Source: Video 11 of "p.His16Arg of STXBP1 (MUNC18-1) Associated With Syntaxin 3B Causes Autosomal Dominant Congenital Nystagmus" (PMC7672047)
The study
The authors examine a variant (p.His16Arg) of human STXBP1/MUNC18-1, a protein involved in neurotransmitter release, found in a family with congenital nystagmus. They express human MUNC18-1, normal or variant, in Caenorhabditis elegans lacking unc-18, the worm homolog, and test behaviour.

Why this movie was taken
It is one of six recordings of single worms, one per strain. The file has no caption; from the order in which the text lists the strains, this should be unc-18(e81) carrying normal (wild-type) human MUNC18-1 under the snb-1 promoter, but no label in the frames confirms the strain. A young adult was placed on an agar (NGM) plate with an OP50 E. coli lawn, left 10-15 min to adapt, then filmed under a stereomicroscope. Single greyscale transmitted-light view; the GFP tag is not imaged. Recordings in this assay lasted 1 min; no clock or scale bar is visible, and about half of the 600 frames are duplicates.

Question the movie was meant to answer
How does a worm of this strain move on the plate, and how far does it travel during the recording?

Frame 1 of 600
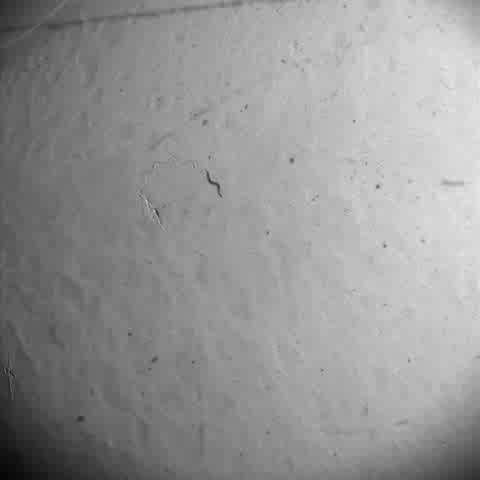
The animal is a single adult C. elegans, probably an unc-18(e81) mutant whose neurons carry normal human MUNC18-1. A worm crawls on its side by passing dorsoventral bends along its body. Cholinergic motor neurons contract the muscle on one side, while the GABAergic neurons they activate relax the opposite side. Each step depends on synaptic vesicle fusion, for which UNC-18 binds syntaxin and helps assemble the SNARE complex. Other work shows that without UNC-18, little transmitter is released and worms are severely uncoordinated, almost paralysed. The snb-1 promoter drives expression across the nervous system, so sustained crawling here would suggest that the human protein can stand in for UNC-18, though that needs comparison with the unrescued mutant.

At the start, the worm holds an S-shaped posture of alternating bends, so opposing muscles are contracted at different points along the body, as expected for crawling. A faint, scalloped groove arches over the agar to its upper end. This is probably the worm's own track, which would mean it was already propagating regular waves before filming and that the lower end is the head. A still frame cannot show whether those waves are travelling now, or how fast.

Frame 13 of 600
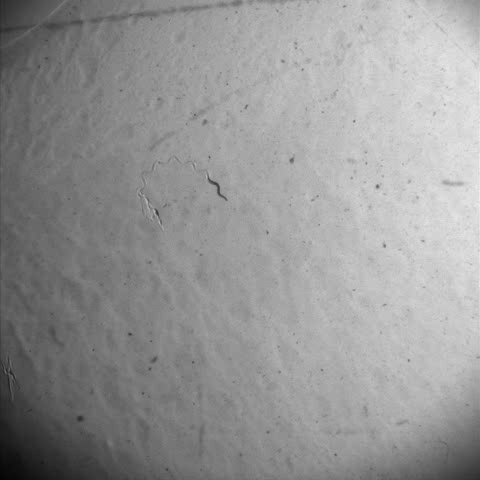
The worm is crawling forward, so its motor circuit is producing travelling bends and not just holding a posture. The leading end advances by roughly a fifth of a body length and swings to a new angle, while the trailing end withdraws and leaves more of the scalloped groove behind it. This supports the earlier reading that the groove is the worm's own track and the leading end is the head, though head anatomy is not resolved.

The bends stay nearly fixed against the agar as the body slides through them, so they are passing tailward along the animal with little slip. In C. elegans generally, forward waves are driven by B-type motor neurons, which also sense the bend just ahead and pass it back. Steady progress here implies that transmitter release at the neuromuscular junctions is sufficient for coordinated crawling, probably through the human MUNC18-1. The interval is too short to judge sustained speed.

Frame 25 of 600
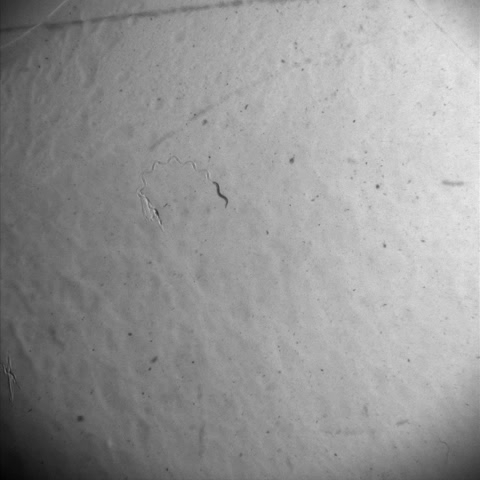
The worm is starting its next undulation at the head while the rest of its body follows the path already laid down. The head first extends along its previous heading, then curls smoothly to the other side, making a new bend opposite in sign to the one behind it. Muscle contraction at the front has therefore switched sides, though dorsal and ventral cannot be told apart here. In C. elegans, head motor neurons such as SMD and RMD help generate this alternation, and B-type motor neurons carry the bend tailward.

The tail keeps withdrawing along the groove as the body advances roughly a quarter of its length, with no pause or reversal. If the 600 frames span one minute, this took about 1.2 s, a plausible pace for a worm crawling on food. Neuromuscular release is thus probably keeping up with repeated side-switching, which fits functional MUNC18-1 but cannot prove rescue without the mutant.

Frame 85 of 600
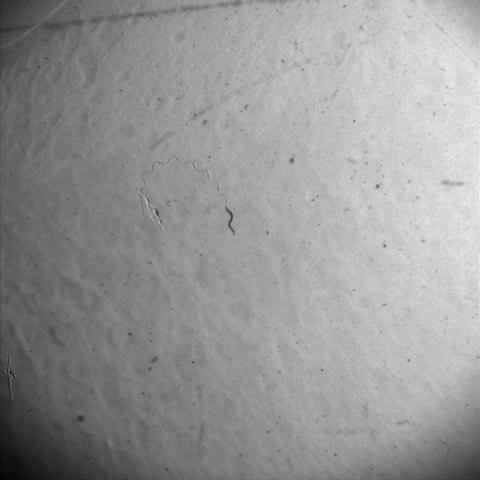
The worm sustains forward crawling through almost one body length, so its motor circuit is repeating the full cycle, not just completing one bend. The tail now lies almost where the head was, and the groove left behind carries the alternating bends the body made. The head swings to one side, back, and out again, about one and a half to two alternations, while the body follows. Each bend must have been relayed from head to tail for the body to hold this path.

There is no reversal, but progress is not quite even: for about 0.6 s midway the body almost stalls while the head holds an inward bend, then it moves off again. Forward command neurons (AVB and PVC in C. elegans) probably stay dominant over the backward ones, with their drive dipping briefly. If the recording is one minute, the interval took about 6 s, or about 0.15 body lengths per second, close to the earlier pace. The course curves only slightly, probably because head bends are nearly balanced between the two sides. Such repetition suggests that vesicle priming keeps pace with release, as expected if human MUNC18-1 works here.

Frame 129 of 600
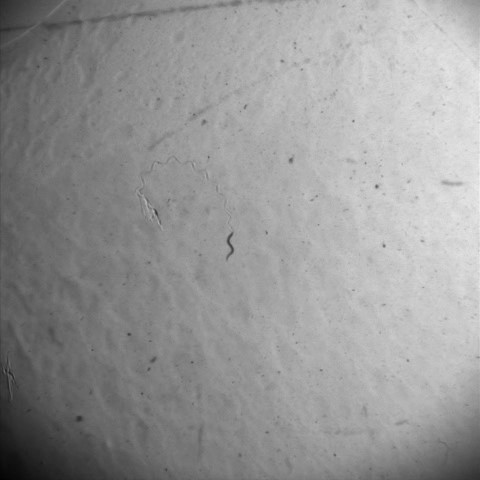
The worm keeps its forward rhythm for almost another body length, and its course keeps bending gently toward the same side. The head swings to one side, back, and out again, about one and a half cycles. The tail now sits about where the head was, and the fresh groove behind it again has the shape of the body bends, so those bends are still being relayed without much slip.

If the recording is one minute, this took about 4.4 s, or roughly 0.2 body lengths per second, with no visible pause or reversal. The rhythm is therefore not visibly fading, as it might if vesicle supply or priming fell behind, though crawling cannot measure release directly.

The whole groove now reads as one broad arc. Earlier I called the head bends nearly balanced; a small, persistent bias toward one side is more likely, probably slightly stronger dorsal or ventral bending. Such arcs also occur in normal worms, so this alone does not indicate a defect.

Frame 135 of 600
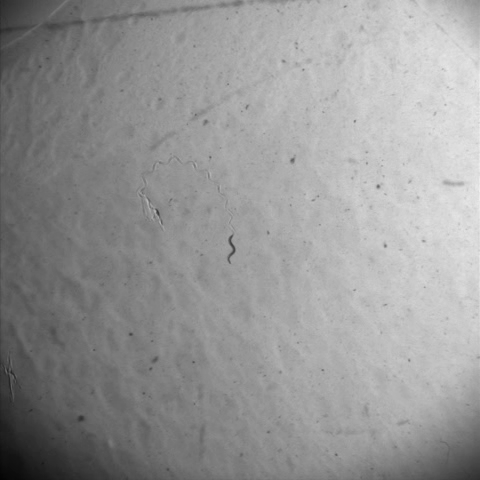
The worm is partway through one head bend, too short a time for a full cycle. The head first continues along its old heading, then hooks to the opposite side, so the front muscles have just switched from one side to the other. In C. elegans, the antagonistic head motor neurons probably alternate here through excitation of one side and inhibition of the other, so both acetylcholine and GABA release matter.

The new bend points toward the outside of the broad arc. The worm is therefore still bending both ways, which fits a mild bias superimposed on alternation and not a one-sided turn.

After allowing for a slight shift of the whole field, the body advances about a tenth of its length along its bends, and the tail leaves a little more groove. If the recording is one minute, this took about 0.6 s, which matches the earlier pace. Forward drive continues without a pause, but this brief interval adds little evidence about MUNC18-1 rescue.

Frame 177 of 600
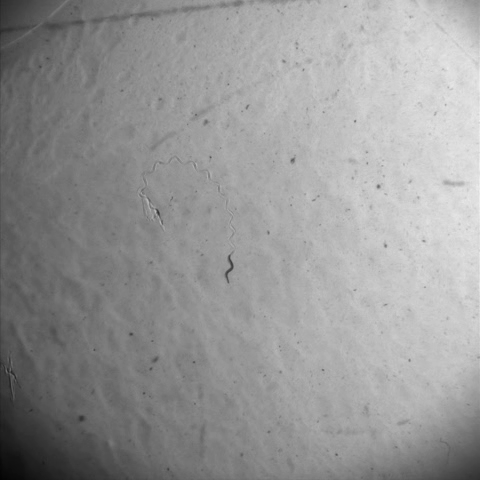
The worm keeps crawling forward but somewhat more slowly, so its forward circuit stays engaged at a lower rate. It covers about two-thirds of a body length in 4.2 s if the recording is one minute, or roughly 0.16 body lengths per second, against 0.2 over the earlier, faster stretch. The head swings out, across and back in about one full cycle, so the rhythm slows along with the speed. That points to a slower undulation rather than more slipping on the agar, and the tail still leaves a bend-shaped groove.

The slowing is steepest in the last 0.7 s, too brief to call a pause. It probably reflects ordinary modulation: in C. elegans generally, dopamine slows crawling on bacteria. Fatigued vesicle release could also slow it, but the bends remain deep and well coordinated, which makes that less likely. The course keeps veering gently toward the same side, so the suspected bias persists.

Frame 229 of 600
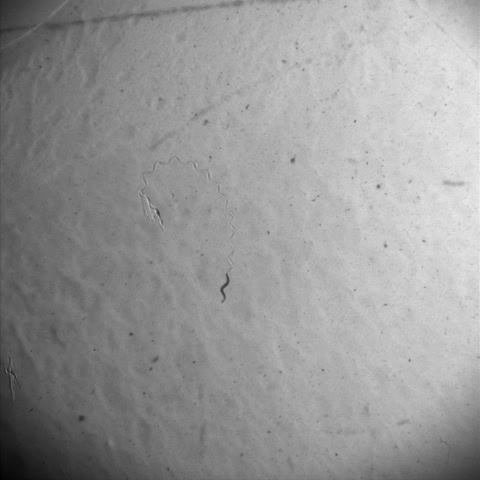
The worm continues forward, but its rhythm slows further while its stride stays about the same. It covers roughly 0.65 body lengths in 5.2 s if the recording is one minute, or about 0.13 body lengths per second, down from 0.16. The head makes a little more than one full cycle, hooking sharply to one side, sweeping back across and starting to curl again. Cycles now take roughly 4 to 4.5 s, against 3 to 4 s just before, and each still carries the body about half its length. The bends therefore still grip the agar and the change lies mainly in their frequency.

Progress is uneven: the body almost stops for a little over half a second in the second half, then picks up again without a reversal. That recovery argues against steadily failing vesicle release and fits a fluctuating forward drive, probably through AVB or food-related dopamine signalling, though neither is seen here. The bends stay deep and ordered, so the head-to-tail relay remains intact. The course still veers slightly to the same side, consistent with the proposed bias.

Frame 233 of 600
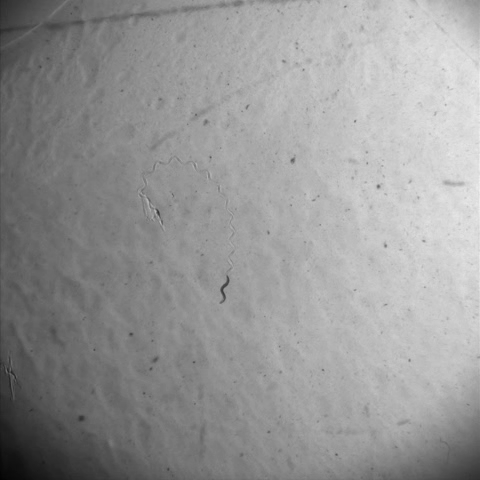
The worm is deepening the head bend it had just begun, and its body creeps forward behind it. Over about 0.4 s, if the recording is one minute, the head tip curls further toward the inside of the broad arc while the tail withdraws by roughly a twentieth of a body length. That is close to the slowed pace of the last stretch, though the step is too small for a reliable speed.

The head muscles on the inner side are therefore probably still shortening, with their opponents relaxed, before the next switch. The bends behind keep their shape and place on the agar, so the body is still sliding through them without obvious slip. An inward bend fits the proposed turning bias, but it is also half of every normal cycle, so it neither strengthens nor weakens that idea. The slowing has not become a stop or reversal, and this brief interval adds no new evidence about MUNC18-1 function.

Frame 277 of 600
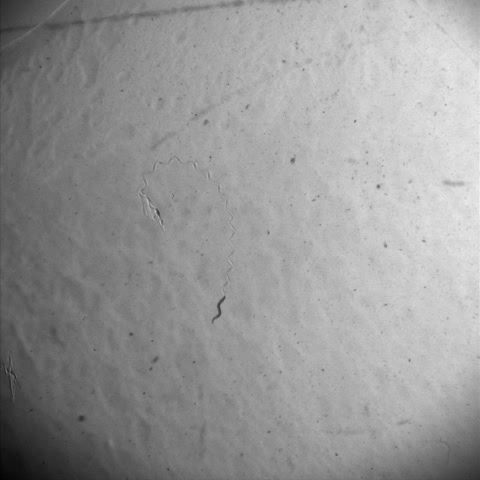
The worm's undulation speeds up again, so the earlier slowing was a reversible change in drive. The head hooks toward the inside of the arc, swings out across the line of travel and hooks inward again, repeating a similar posture after about 3.4 s if the recording is one minute; recent cycles took roughly 4 to 4.5 s. The body advances about 0.7 of its length in 4.4 s, or about 0.16 body lengths per second, up from 0.13, with no visible pause or reversal.

Distance per cycle stays near half a body length, so the recovery comes from frequency and not from a longer stride, while the tail still leaves a bend-shaped groove. Such a rebound makes progressive exhaustion of vesicle release less likely and fits fluctuating premotor or dopamine-related modulation, though neither is observed. The course veers a few degrees further toward the inside of the arc, consistent with the turning bias. Continued alternation and relay again fit working MUNC18-1, but comparison with the mutant is still needed.

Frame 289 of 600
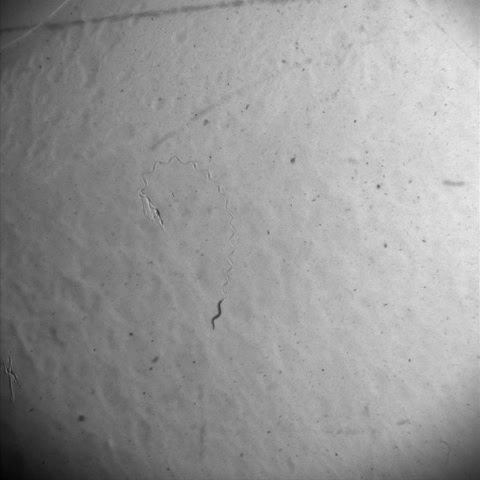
The worm is switching its front muscles to begin the outward half of the next head bend while its body keeps sliding forward. The head starts hooked toward the inside of the arc, then uncurls until its tip points down the line of travel and slightly outward. The inner-side muscles are therefore probably relaxing as the outer side takes over, the excitation-inhibition exchange described earlier.

The tail withdraws by roughly 0.15 body lengths in 1.2 s, if the recording is one minute, and leaves a little more groove. At about 0.13 body lengths per second this is somewhat below the recent average of 0.16, so the rebound is not a steady faster pace. However, speed can vary within one undulation, and this is under half a cycle. The bends behind the head keep their order and hold the agar, with no reversal, so the head-to-tail relay remains intact. This adds little new evidence about MUNC18-1.

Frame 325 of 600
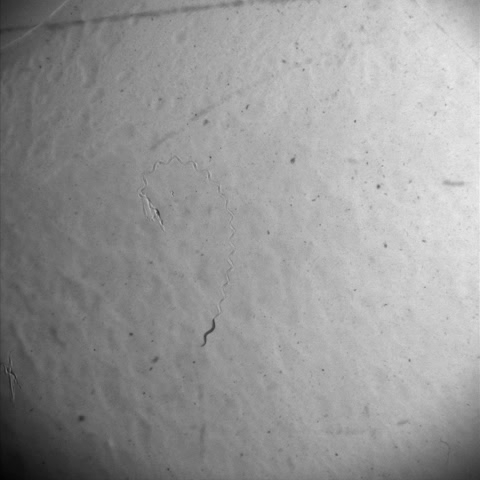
The worm completes another undulation at its recovered tempo, so the forward circuit is still driving a regular rhythm and the recent slow stretch was only a brief dip. The head passes from slightly outward to a clear inward hook, back outward, and starts inward again. One cycle takes about 3.2 s if the recording is one minute, close to the earlier rebound. The body advances roughly 0.6 body lengths in 3.6 s, or about 0.17 to 0.18 per second, with small fluctuations but no reversal.

The heading veers several degrees further inward although the head swings almost equally far to both sides of the line of travel, about 50 degrees inward and 40 to 45 outward. A bias too small to stand out in any one bend, once averaged over whole cycles, could therefore be enough to curve the course. Slightly unequal drive to opposing neck muscles is a probable source, and proprioceptive feedback could contribute. The tail leaves fresh bends in the groove, so the head-to-tail relay holds. Transmitter release is sustaining rhythmic crawling about halfway through the recording, consistent with functional MUNC18-1.

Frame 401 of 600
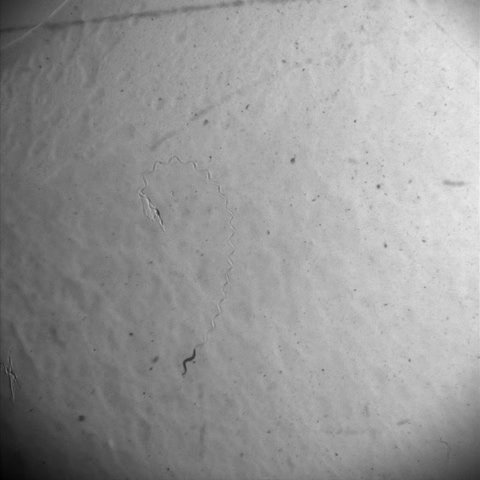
The worm's forward rhythm slows again while it keeps nearly the same distance per wave, so its motor circuit seems to vary tempo more than stride. The head hooks inward, swings outward and repeats this pair of postures, completing about two cycles at roughly 3.7 s each if the recording is one minute, against about 3.2 s before. The body advances nearly 1.2 body lengths in 7.6 s, or about 0.15 per second, with no visible reversal. The faster tempo was therefore temporary.

The fresh groove keeps the bend pattern, so the head-to-tail relay still works and slip is small. A fluctuating premotor drive or food-related modulation probably sets the tempo; a mild limit on transmitter release cannot be excluded, but the deep, ordered bends give no sign of it.

The course veers further inward at first. At about 38 s the front of the body makes its deepest outward bend of the forward run, and the head then points outward across the old line of travel. In C. elegans, single bends that break the regular wave can redirect the path (PMC3391229), so this bend may end the inward arc. Adding the intervals so far, the worm has crawled roughly six body lengths in 40 s, as expected if MUNC18-1 supports sustained release.

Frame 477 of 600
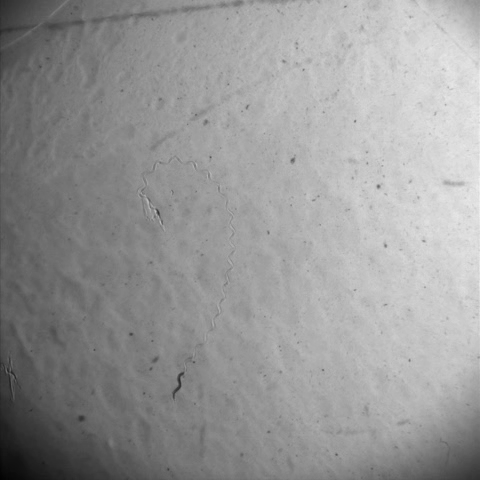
The worm crawls forward for most of this interval, then switches into reverse. Over about the first 6.8 s, if the recording is one minute, the head completes nearly two outward-inward cycles and the body advances just under one body length, or roughly 0.14 per second. At about 47 s the advance stops and within a few tenths of a second the body slides backward. The head withdraws, exposing the short groove it has just cut, and the tail re-enters its own track. By the end the worm has backed up about a tenth of its length, with almost no pause between the two directions.

The bends stay ordered and now shift toward the head, so a change in balance from forward (AVB, PVC) toward backward (AVA) command neurons is more likely than failing release at the muscles. Short reversals are normal in worms on food.

Before the switch the course bends back outward by roughly 10 to 15 degrees, with inward and outward head swings about equal. The turning bias I called persistent has therefore lapsed, which argues against a fixed asymmetry. The worm has covered roughly seven body lengths, still consistent with functional MUNC18-1.

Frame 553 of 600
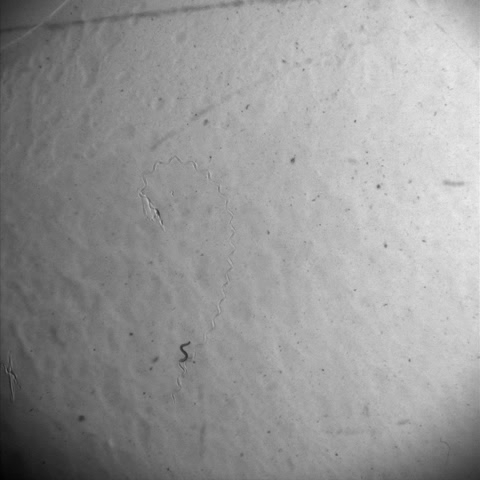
The worm's motor programme is now in sustained backward crawling. The tail leads: the head end withdraws and exposes the groove it had cut, without the body turning around. If the recording is one minute, it backs up about 1.2 body lengths in 7.6 s, faster in the first half.

The tail swings from side to side, the body bends deepen by roughly a third, and each bend travels from tail to head. In C. elegans generally, AVA and related command neurons promote this through A-type motor neurons, which can generate the backward rhythm themselves (PMC5780044), while the forward circuit is suppressed. Within about 1.5 s the tail leaves the old groove, so the worm is making new bends, not just sliding back passively. No trigger is visible, and spontaneous reversals are normal.

Coordinated backing suggests that transmitter release also supports the backward circuit, as expected if MUNC18-1 works. It adds path length but reduces net displacement.

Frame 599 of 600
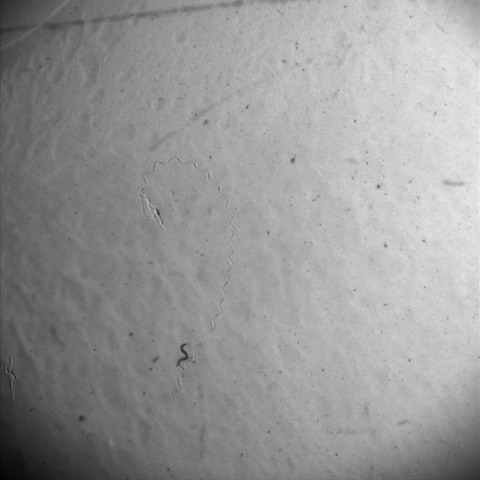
The worm ends its reversal and returns to forward crawling, so the balance of its motor circuit has swung back. If the recording is one minute, the tail keeps leading for about 1.7 s, more and more slowly, and curls to the other side. The worm then slides forward through the bends it has just made, and its posture returns briefly to that at the start of the interval. In the last 3 s it advances about a quarter of a body length, which puts it only about a tenth of a length beyond where this interval began. The head probes slightly beside the old groove.

In C. elegans generally, this switch comes as AVA activity falls and AVB and B-type motor neurons regain control. The worm resumes close to its old heading without a deep turn, although longer reversals often end in one.

In total it has crawled roughly nine body lengths, including the backing, with less net displacement. Sustained, switchable locomotion is consistent with functional human MUNC18-1; measuring rescue still requires the mutant and normal worms.

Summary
This worm, probably an unc-18(e81) mutant expressing normal human MUNC18-1, crawls by alternating contraction of opposing body-wall muscles and relaying each bend along the body. In C. elegans this needs acetylcholine and GABA release, which depends on UNC-18 and SNARE assembly; unc-18 null worms are virtually paralysed (PMC8614121). If the recording lasts 60 s, the worm crawled forward for about 47 s, its body sliding through bends that stayed nearly fixed on the agar and were left behind as a scalloped groove. Speed averaged about 0.15 body lengths per second at first, rose to 0.19 by 13 s, fell to 0.13 by 23 s, recovered to 0.17-0.18 by 33 s, then slowed to about 0.14-0.15, with two near-stalls of about half a second. The course arced inward until about 38 s, then bent partly back. At about 47 s the worm switched almost without pause to backing with deeper bends that travelled from tail to head, probably as drive moved from B-type to A-type motor neurons. At about 57 s it resumed forward crawling. Transmitter release itself was not imaged; rhythm, relay and switching only imply it.

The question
The worm moves mainly by sustained, coordinated forward crawling, with one reversal late in the recording. It travels roughly seven body lengths forward, backs up about 1.4 and regains a quarter, about nine in total, but ends only about five from its start. Frames 1, 129, 233 and 325 show the advance; frames 477 and 553 fall within the backing, and frame 599 shows the worm well behind the far end of its groove. The movie answers clearly how this individual moves, but distance only partly: there is no scale bar or clock, and the strain is inferred. In the five companion recordings, single worms cover from about 2 to 13 body lengths when the path of the body centre is followed, and this worm's 8 by that measure falls between; the frames do not name their strains. One worm per strain cannot establish rescue.

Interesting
First, undulation period varied from about 2.6 to 4.6 s while distance per cycle stayed near half a body length. Premotor or dopamine-related drive may set tempo separately from wave shape; in other work, dopamine-deficient worms show larger swings in speed (PMC3374838). I am fairly confident of the pattern and less so of its cause; tracking midline curvature in many worms, with dopamine-deficient controls, would test it.

Second, the heading rotated inward by about 60 degrees over 38 s although head swings to the two sides were nearly equal late in the arc, then turned back outward after an unusually deep outward bend. This could be a small, changing dorsoventral bias and not a fixed defect. Confidence is low to moderate; identifying the ventral side and imaging calcium in SMD and RMD neurons would help.

Third, the visible track before filming starts beside a disturbed patch of agar and is only about three body lengths long, some 20 s of crawling at the filmed pace. The worm may have lingered there, then switched from dwelling to roaming. Confidence is low, because older tracks may be invisible, or the patch may mark where the worm was set down or disturbed; filming the whole adaptation period would decide.

